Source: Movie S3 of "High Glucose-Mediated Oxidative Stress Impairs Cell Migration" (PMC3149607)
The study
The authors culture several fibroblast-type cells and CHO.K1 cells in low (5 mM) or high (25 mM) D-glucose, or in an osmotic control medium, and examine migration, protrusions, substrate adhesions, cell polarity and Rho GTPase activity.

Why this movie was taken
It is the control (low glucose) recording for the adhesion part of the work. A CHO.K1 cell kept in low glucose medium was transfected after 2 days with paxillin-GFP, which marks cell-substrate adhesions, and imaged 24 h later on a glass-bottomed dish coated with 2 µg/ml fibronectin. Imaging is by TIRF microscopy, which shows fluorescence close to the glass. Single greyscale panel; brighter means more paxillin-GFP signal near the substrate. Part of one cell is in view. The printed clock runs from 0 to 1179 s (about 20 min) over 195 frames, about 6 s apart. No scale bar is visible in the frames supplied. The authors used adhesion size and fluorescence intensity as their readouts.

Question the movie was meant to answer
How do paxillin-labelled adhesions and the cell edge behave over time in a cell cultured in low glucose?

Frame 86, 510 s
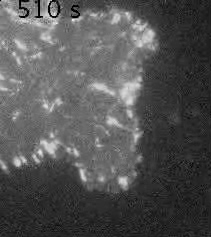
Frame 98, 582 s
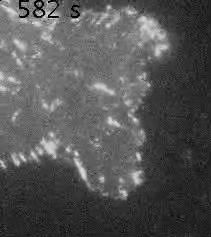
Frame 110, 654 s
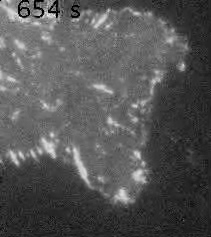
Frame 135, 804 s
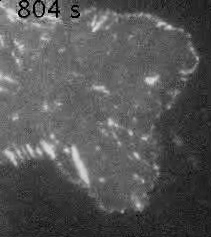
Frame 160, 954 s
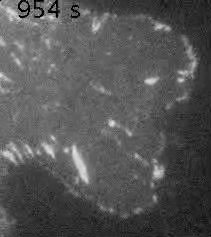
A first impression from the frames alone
A strong edge-parallel adhesion is bypassed by a new membrane fringe without dissolving or moving. Seen: a streak forms on the flank at about 498 s, lengthens along the edge, thickens by about 800 s, and becomes the largest single adhesion in view. From about 700-720 s a paxillin-dotted fringe spreads past it on the outer side, yet the adhesion stays in place and bright to the end. Established: adhesions along a concave side often anchor contractile bundles. Inference: a bundle may stay anchored while Arp2/3-type protrusion restarts beyond it, so this contact ends up inside the cell as a former border. Protrusion and a strong anchor therefore coexist within a short distance.

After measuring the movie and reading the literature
Big edge adhesion stays as cell spreads past
In one cell, a large adhesion that formed along the edge stayed nearly still and kept its paxillin while the edge resumed spreading and left it inside, but some other adhesions nearby did the same and nothing in the movie shows why.

What the movie cannot test comes first: only paxillin was imaged, so a contractile bundle, load at the adhesion and Arp2/3 are all inference. One supporting argument also failed on checking. I had read the streak's survival as selective, with differently oriented neighbours fading. The fading lower-margin row in fact points nearly the same way (55-57 against 67 degrees), and 6 of 38 adhesions present at frame 126, including the streak, keep at least 90% of their signal to frame 193.

The observation itself stands, in one streak of one cell. A short adhesion on the inner flank of the lower lobe lengthens along the edge from 12 px at 510 s to 39 px at 690 s, partly by merging with earlier dots, then stops lengthening. At 696-750 s signal appears just outside it, rising from 66-69 to about 100 grey levels while cytoplasm and remote background hardly change. The edge beside it moves from 9 to 26 px by 870 s. The streak shifts by no more than about 2-3 px, and its signal stays at 1.00-1.12 of the starting value, with the caution that its peak sits on the display plateau.

It is not alone. A compact adhesion at the upper concave corner is passed at about the same time and keeps 82%. Of seven adhesions near the edge that ended clearly farther inside, three kept at least 80% and four did not, and one of the three was probably refilled by newer adhesions. In the high-glucose movie a covered edge streak fades almost completely, but so do most adhesions there: 36 of 39 end below half over a longer interval. One cell per condition supports no claim about glucose.

The reading I keep is ordinary: an adhesion matured at the edge, the lamellipodium restarted, and the mature adhesion stayed put inside the lamella. This is how stepwise spreading is described in the nearest paper. A bundle along the concave flank, as in the arc model, is possible, but a large member of the neighbouring row pulled in a shared direction explains the geometry about as well. A relaxed, slowly dissolving remnant is not excluded.

The source figure shows the streak near the edge at 750 s and well inside it at 1200 s, while the paper counts only maturation. What remains new is small: a large adhesion along a side flank was bypassed intact, once. Whether it still carried load needs actin, myosin or traction imaging.

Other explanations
1. Within the kept reading: the streak is a large member of the neighbouring row, pulled the same way, and is edge-parallel only because the flank runs that way (about 35%). For: 55-57 against 67 degrees. Against: it is much longer and outlasts the row.
2. Passive remnant: tension fell, the fringe advanced, and a large adhesion is slow to disassemble (about 20%). For: the edge passes after lengthening ends; large S4 adhesions fade slowly. Against: no decline over about 400 s. Not excluded.
3. Membrane already outside came down into the TIRF field (about 7%). For: TIRF sees only near-glass membrane. Against: steady advance for minutes, with edge dots, and steady cytoplasm and background at onset.
4. Fibrillar adhesion or aggregate (about 3%). Against: assembled in about 3 min from edge dots and does not slide inward.
5. Drift, repeated frames or bleaching: no near-duplicate frames. Over frames 126-193 the three registered adhesions shift at most about 3 px, in differing directions. General fading would lower the streak, not hold it.

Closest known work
Nearest: PMC2535565 (opened, passages). Most leading-edge adhesions stay put, new ones set the lamellipodium/lamellum boundary, and the lamellipodium regrows beyond it. Same: the edge advances past stationary adhesions. Left as new: only that this was a large streak lying along a side flank.
PMC4714978 (opened, passages): adhesions at the ends of contractile arcs enlarge and turn along the arc; those perpendicular shrink. Similar to the proposed mechanism, but actin was imaged, in U2OS; its orientation rule is not shown here.
PMC4167701 (opened, passages): filopodial shaft adhesions overrun by the lamellipodium lengthen, then widen. Differs: filopodial origin, and the edge typically pauses at the adhesion's far end.
PMC3391238 (opened, passages): CHO.B2 on fibronectin have some larger, stable adhesions in more distal parts of protrusions, and large rear adhesions that signal weakly. No such bypass in the passages read.
From memory only, not found or opened: work by the source authors on myosin IIB and non-protrusive borders in CHO cells.

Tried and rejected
Rejected: selective persistence by orientation. My first report compared the streak with three declining windows and left out the other three: two were nearly empty, with residual signal falling from 443 to 35 and 533 to 0, and one at the lower right rose from 9 to 2,151 as a new edge adhesion formed. The full count shows the streak is among 6 of 38 that hold.
Failed: first segmentation merged objects; first S4 line missed by about 13 px; S4 edge distance was not measurable; a check errored and a check returned nothing, both replaced by a check. The late half-maximum edge is unreliable.
Could not be run: actin, myosin, traction, laser cutting.
Searches found no identical report, but cover only openly licensed titles and abstracts.

